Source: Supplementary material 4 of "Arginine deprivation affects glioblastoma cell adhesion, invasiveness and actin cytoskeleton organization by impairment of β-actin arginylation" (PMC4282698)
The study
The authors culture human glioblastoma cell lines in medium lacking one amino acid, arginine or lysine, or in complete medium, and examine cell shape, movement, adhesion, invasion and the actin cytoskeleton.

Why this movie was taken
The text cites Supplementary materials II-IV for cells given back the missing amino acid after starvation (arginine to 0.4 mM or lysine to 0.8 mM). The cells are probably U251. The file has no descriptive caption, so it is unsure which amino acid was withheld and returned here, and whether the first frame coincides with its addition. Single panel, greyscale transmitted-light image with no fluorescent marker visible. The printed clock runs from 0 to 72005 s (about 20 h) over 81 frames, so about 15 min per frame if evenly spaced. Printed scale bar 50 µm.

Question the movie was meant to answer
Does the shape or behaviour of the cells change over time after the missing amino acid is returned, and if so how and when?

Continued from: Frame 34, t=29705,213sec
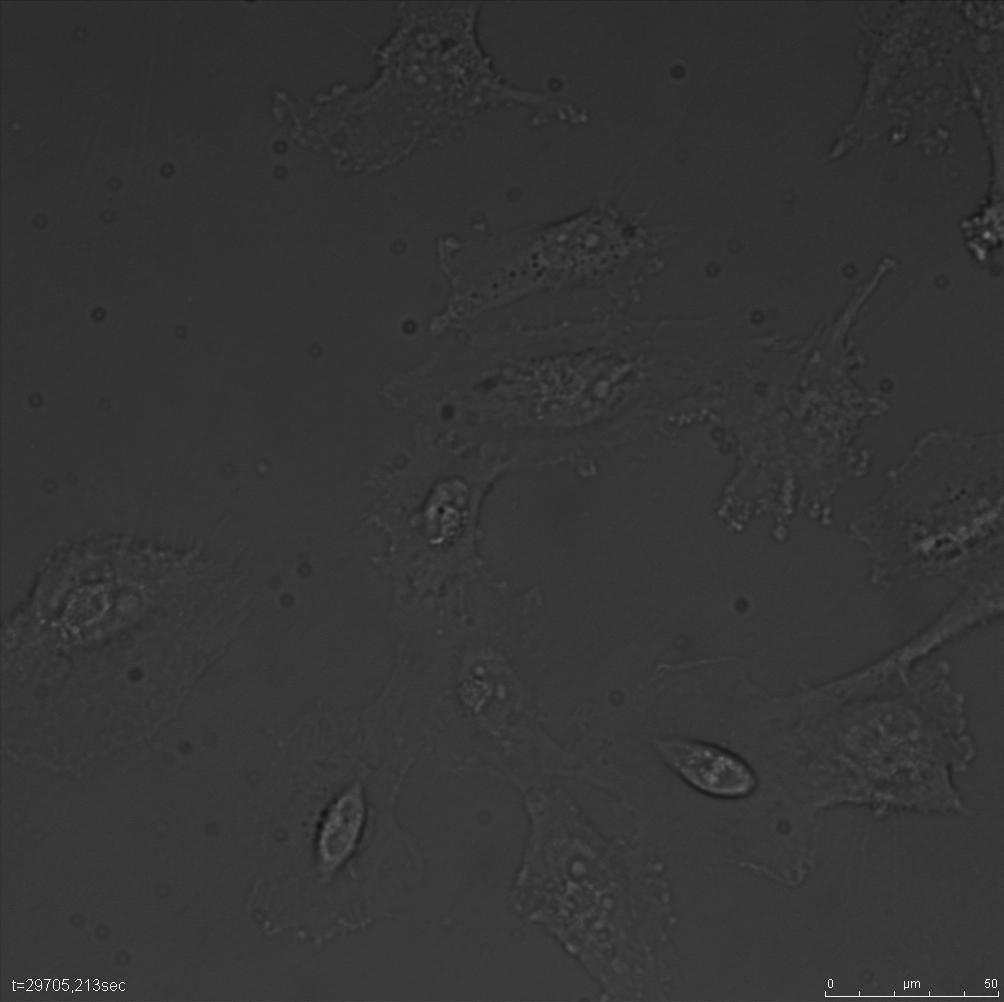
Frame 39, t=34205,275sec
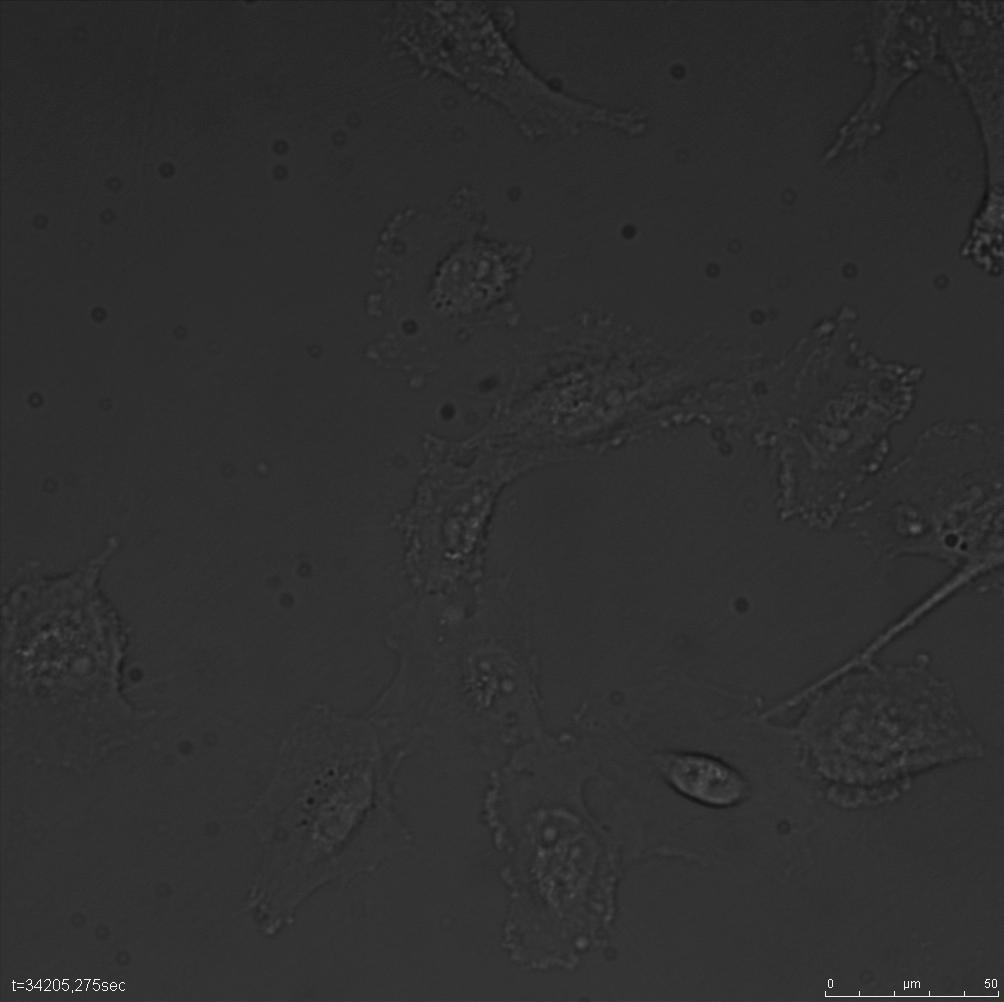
Motility continues, and the cell with dark vesicles above the central cell keeps the pace it has had since its neighbour's process let go. Its nucleus travels about 30 µm toward the left over 75 minutes, faster at first, close to the 22-24 µm per hour of the preceding hours, while the central cell's nucleus moves far less. A broad, scalloped lamella leads and the tapered rear is drawn in, as expected when actin protrusion is coupled to myosin-driven release. It is therefore a persistent migrator, not one that starts only now.

The left spindle gradually flattens without dividing, and its skirt narrows into a tail; its compact shape was therefore a reversible contraction, while the right spindle persists. The lower-right cell rounds its outline and raises a pleated, probably ruffling, lower margin. The band above it narrows into a taut cable, supporting its assignment to a neighbour.

The top cell withdraws its left lamella, the bottom cell its lower tail, and the left cell its right-hand process within the last 15 minutes. This vigorous remodelling fits recovery, but remains unsynchronised and lacks a starved comparison.

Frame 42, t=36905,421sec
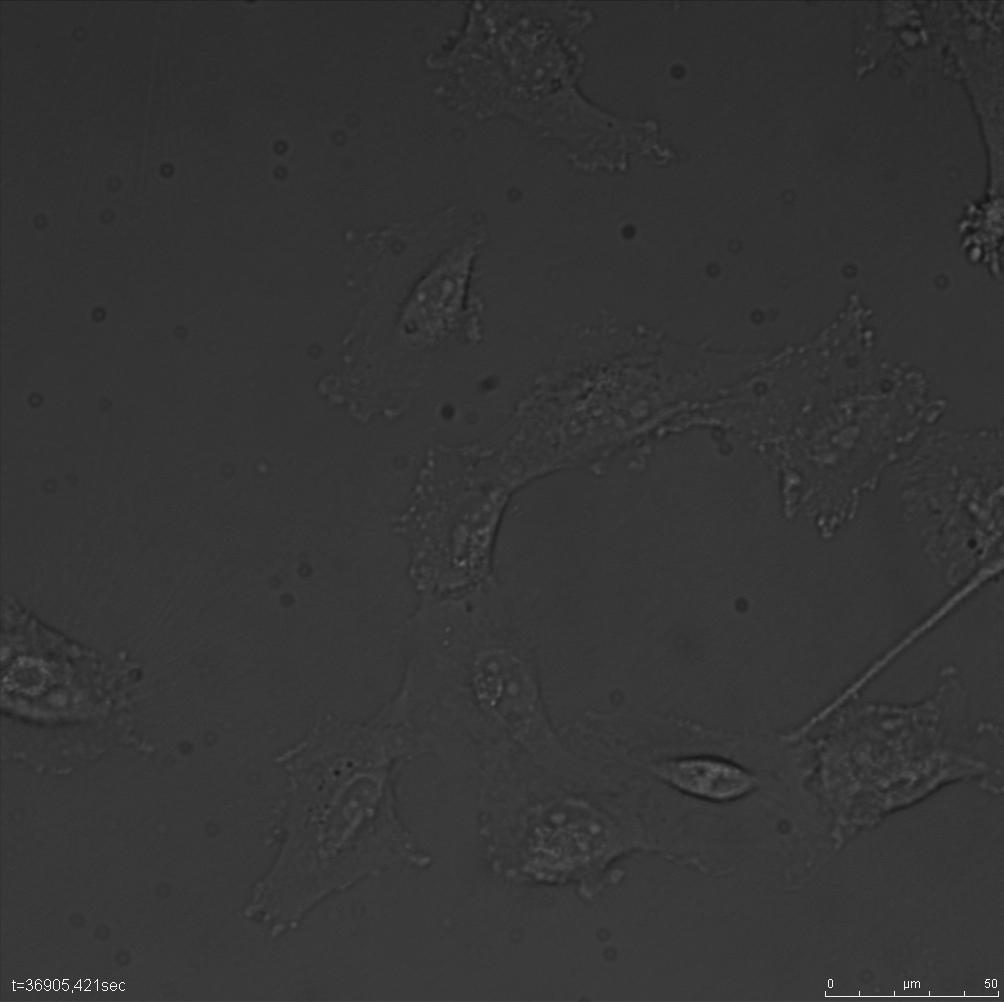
The cells keep cycling through protrusion and retraction, and the migrating cell above the central cell continues with less speed or persistence. Its nucleus advances only about 10 µm, now down and left, while its lamella reaches further and a steep, straight rear edge forms, suggesting that rear contraction has yet to release fully.

The top cell's body shifts toward the right, and in the last 15 minutes its thin right-hand process broadens into a ruffled lamella, probably as actin protrusion resumes along it. The bottom cell withdraws its lower lobe by roughly 20 µm, mainly in the last half hour, leaving a concave edge consistent with tension between remaining anchors. The left cell thickens again as its upward spike is lost.

The right-hand cable straightens early as its side link to the lower-right cell disappears, consistent with sideways tension being released. That cell's pleated margin becomes spiky. The right spindle persists undivided. Motility continues without synchrony, so recovery remains unproven.

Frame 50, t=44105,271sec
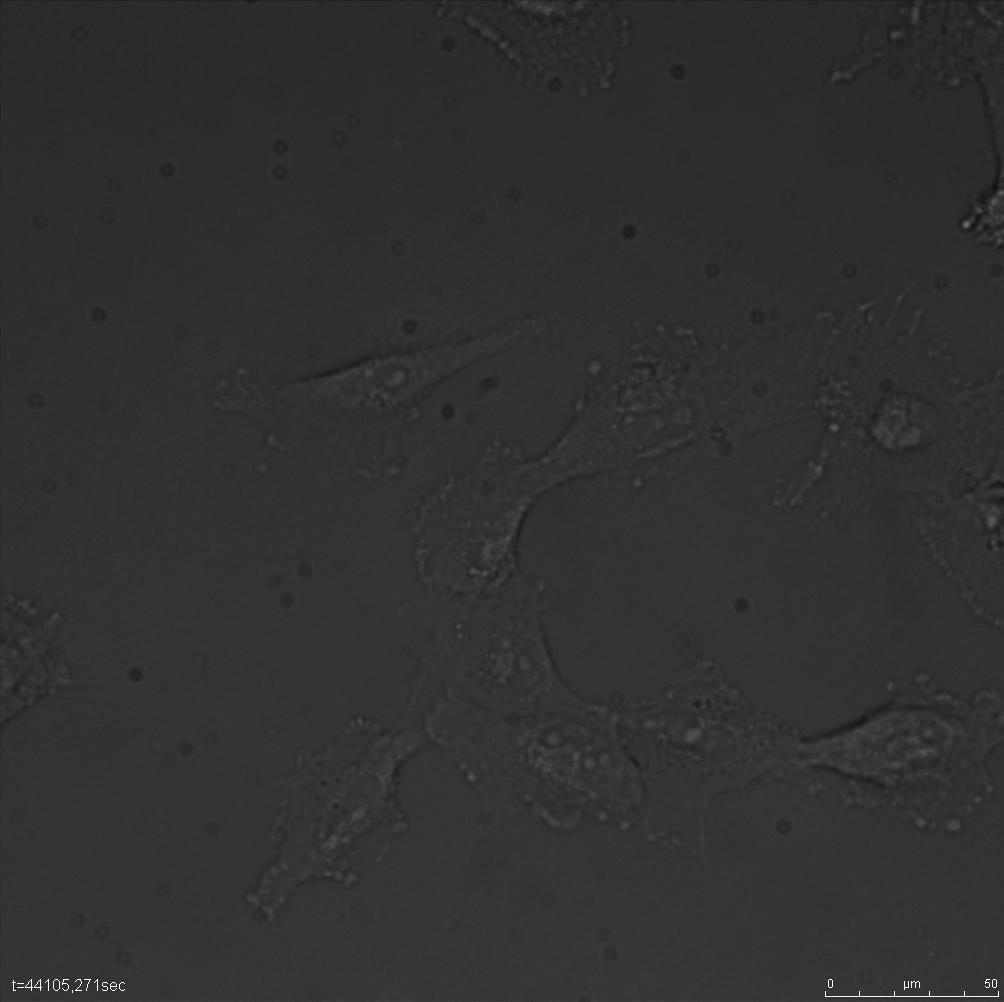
The last compact spindle now spreads, while the migrating cell makes another step. The spindle begins flattening within about 45 minutes, then broadens over the next hour into a granular cell with a thin lamella and one visible nucleus. Like the left spindle, it was therefore in a reversible contracted state, not dividing.

The migrating cell's nucleus moves about 30 µm, mostly down past its old position. The cell briefly compacts, then draws out with a small ruffled front at the left and a long tapered rear, as myosin contraction followed by renewed protrusion would produce. The top cell loses its new right-hand lamella and withdraws to the top edge, and the left cell withdraws toward the edge.

The cable's tip lets go of the lower cells, swells into a knob and draws back by roughly 10 µm over about 45 minutes; the whole cable then vanishes within 15 minutes, probably by recoil once it was detached. The lower-right cell remains, supporting separate ownership, and extends a tapered process toward the spreading former spindle. The bottom cell's nucleus moves about 17 µm upward, bringing it against its neighbours. Spreading is more extensive, but retractions continue and the starved comparison is still missing.

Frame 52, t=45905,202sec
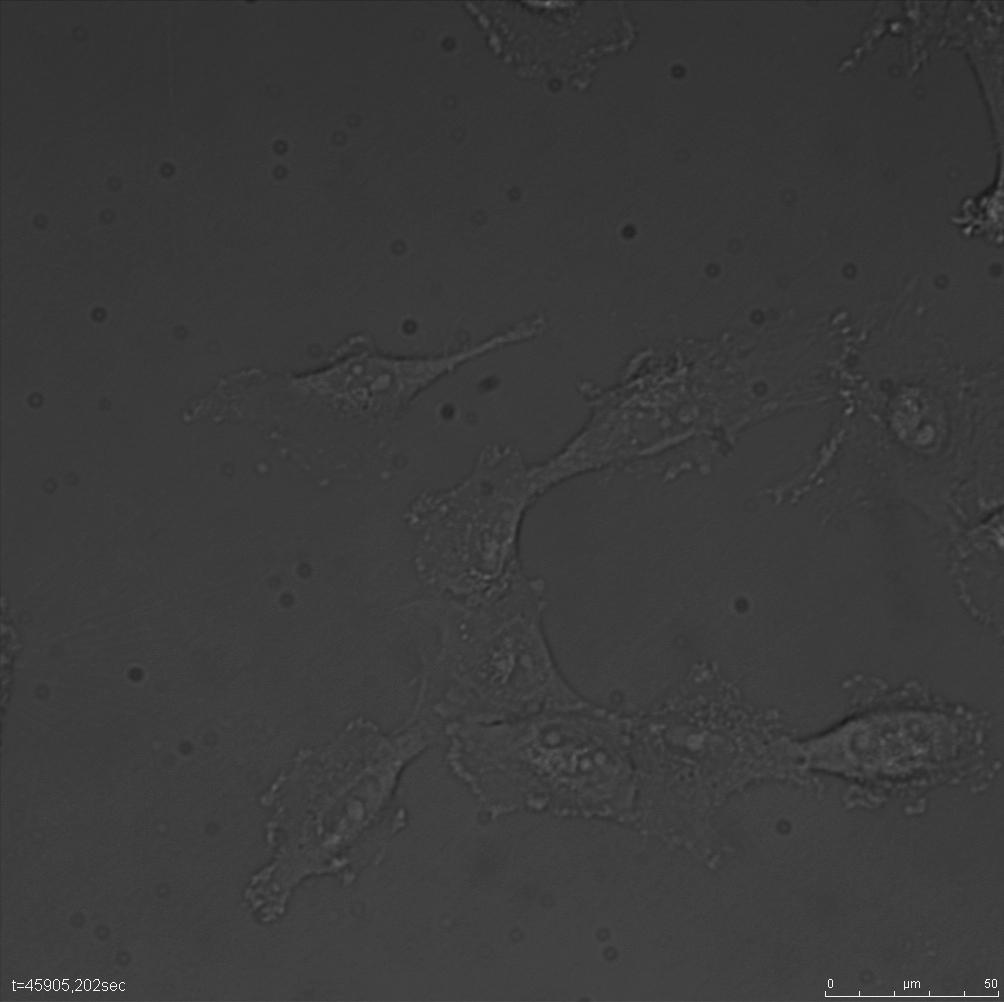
The migrating cell keeps its polarity and prepares for another step: its leading lamella advances about 10 µm to the left, but its nucleus moves only about 4 µm. The rear tail thins into a narrow process while its tip stays put, consistent with myosin tension against an adhesion that has not yet failed.

In the lower cluster, spreading continues. The bottom-middle cell's folded lower margin opens into a ruffle-edged lamella, and the former spindle pushes its lower edge further out, still touching the lower-right cell. That neighbour draws in its lower right skirt around an oval body, without dividing.

On the right, the cell with the prominent nucleus loses its spiky upper fringe as the nucleus shifts about 6 µm away from its left neighbour. A beaded border between the two becomes more continuous, perhaps ruffles or retracting membrane at their contact. The left-margin cell withdraws almost out of view. Motility thus persists past 12 hours, still unsynchronised and without a starved comparison.

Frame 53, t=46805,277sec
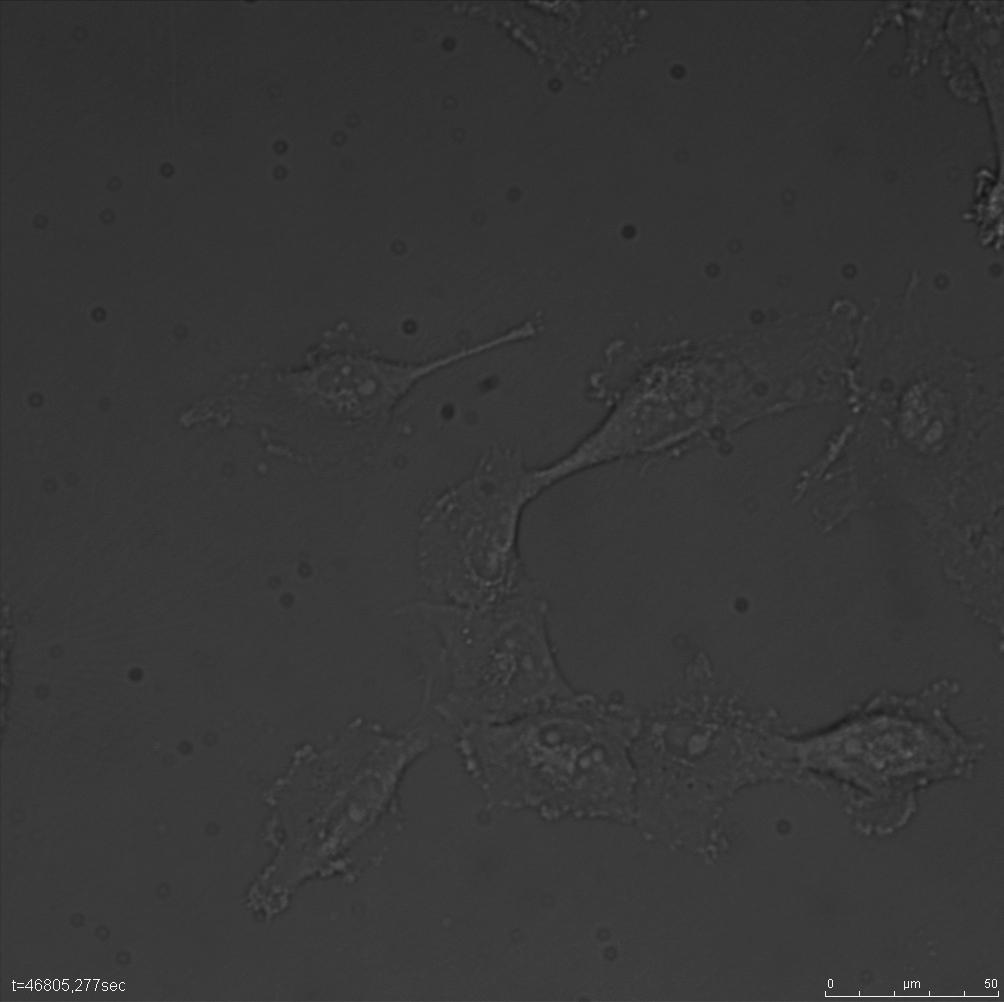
The cells keep exchanging protrusion for retraction, and the migrating cell is loading its rear without releasing it. Its tail thins to a taut strand whose tip holds its place, while the nucleus advances only about 3 µm and the broad lower lamella draws in, leaving a thicker fold at the leading tip. Protrusion is probably narrowing toward that front as myosin tension builds against the surviving rear adhesion.

The lower-right cell reverses its recent withdrawal: its oval body becomes angular, and a rounded lobe with a ruffled rim pushes out below, as local actin polymerisation would produce. At the right margin, a steep-edged cell gives way to a flat granular sheet, so it has probably spread, or moved away to expose a neighbour.

The beaded edge near the prominent nucleus retracts about 6 µm, supporting retracting membrane there, while a faint lamella appears just below. The cells still show no synchrony and no division.

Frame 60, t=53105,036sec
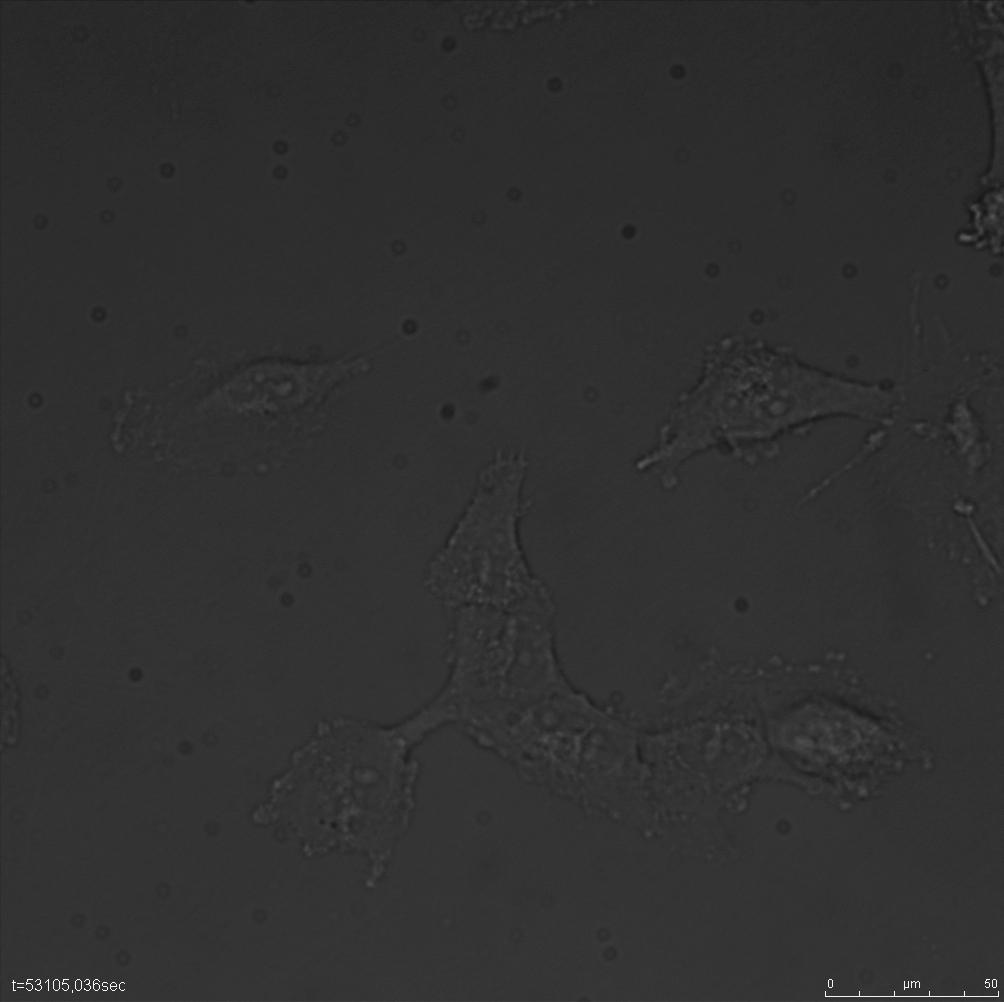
The migrating cell at last releases its rear, which supports the reading that its tail was under tension. The tail holds for about 30 minutes and is gone 15 minutes later, leaving a bright bead at the old tip. The bead stays there for about another 15 minutes, then travels about 40 µm to near the cell body in the next 15, so the tip adhesion probably outlasted the tail and the detached remnant was reeled in on a thin tether. The nucleus travels about 27 µm to the left and the front about 22 µm, so protrusion and rear release together make a full step.

A second release follows on the right. That cell's tapered process thins gradually, then breaks from the middle cell within the last 15 minutes, recoiling nearly 40 µm. Its right-hand lamella has meanwhile narrowed.

The bottom-left spindle flattens into a ruffled cell tethered to the cluster, and the lower-right cell compacts briefly, then extends a broad upper lamella. The prominent nucleus shifts rightward and becomes narrow, probably squeezed as its cell retracts, leaving a thread behind. Motility remains vigorous after 14 hours, but unsynchronised.

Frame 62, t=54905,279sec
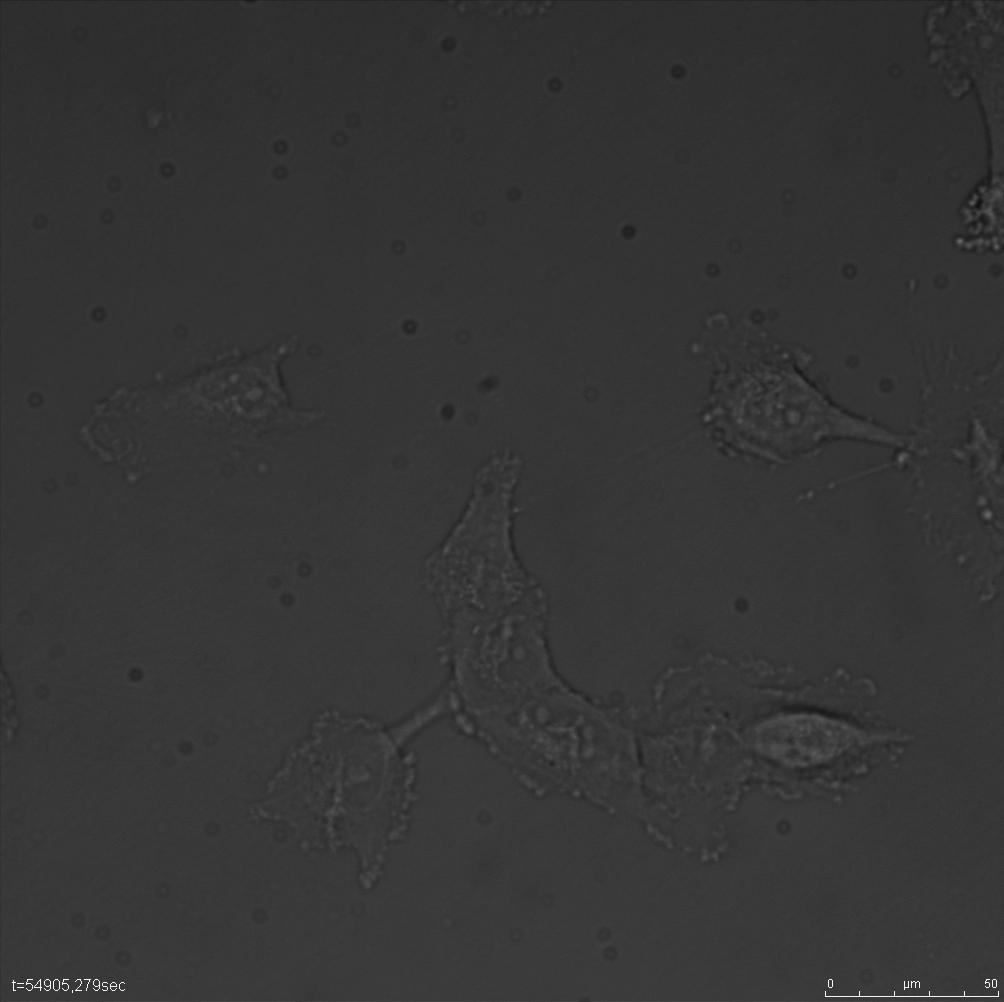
The migrating cell takes another step soon after the last. Its tail tip holds for the first 15 minutes, then is lost in the next 15, leaving a concave rear between two corners, as myosin tension across the remaining anchors would produce. The nucleus and front each advance about 8 µm, so protrusion and rear release remain coupled.

On the right, the recoiled cell finishes withdrawing its left process within 15 minutes and compacts. It then puts out a small ruffled lamella at its upper left, while its opposite process narrows to a stalk still anchored at the tip. This may be early repolarisation. Beyond it, the knobbed thread is drawn away, and the top-right corner cell spreads a ruffled lobe.

The lower-right cell contracts into a spindle with a tapered tail while its upper lamella ruffles, so protrusion and contraction coexist; it does not divide. The bottom-left cell's tether thins but holds. Activity remains local and unsynchronised.

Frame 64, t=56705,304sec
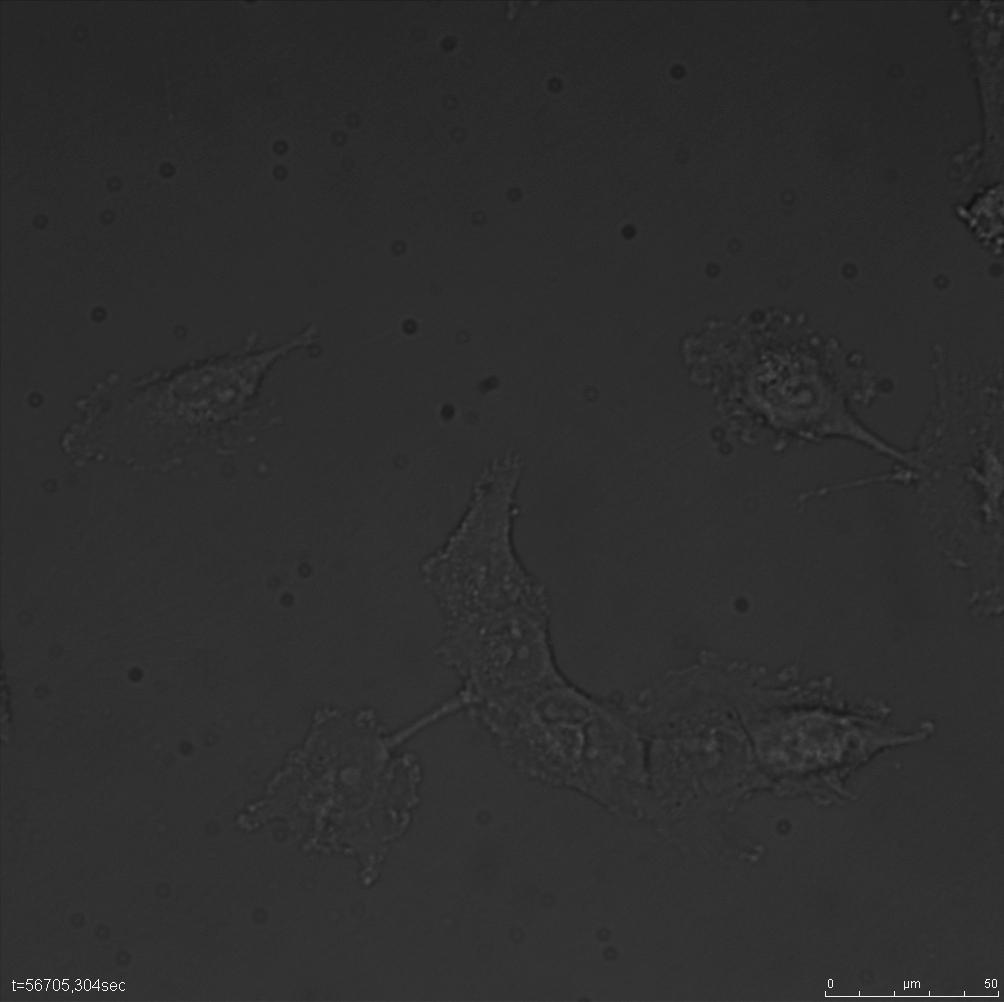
The recoiled cell on the right is repolarising, which supports the earlier hint. Its ruffled lamella first arcs over the upper side, then spreads around much of the body with a lobed, beaded rim, while the opposite stalk thins but stays attached. Actin protrusion is probably resuming while the old rear adhesion still holds.

The migrating cell resolves its two-cornered rear: its lower corner disappears within 15 minutes, and the upper one becomes the only tail. Its nucleus and front move left by roughly 8 and 6 µm, but the tail tip lengthens backward by several micrometres in the last 15 minutes, so the rear is not simply being dragged.

The lower-right spindle loses its steep rim and flattens without dividing, again a reversible contraction, while its tail extends about 7 µm and its border with its neighbour sharpens. The bottom-left cell's tether thins and lengthens as the cluster's folded edge smooths, suggesting tension. The top-right corner cell withdraws its lobe. Recovery remains unproven.

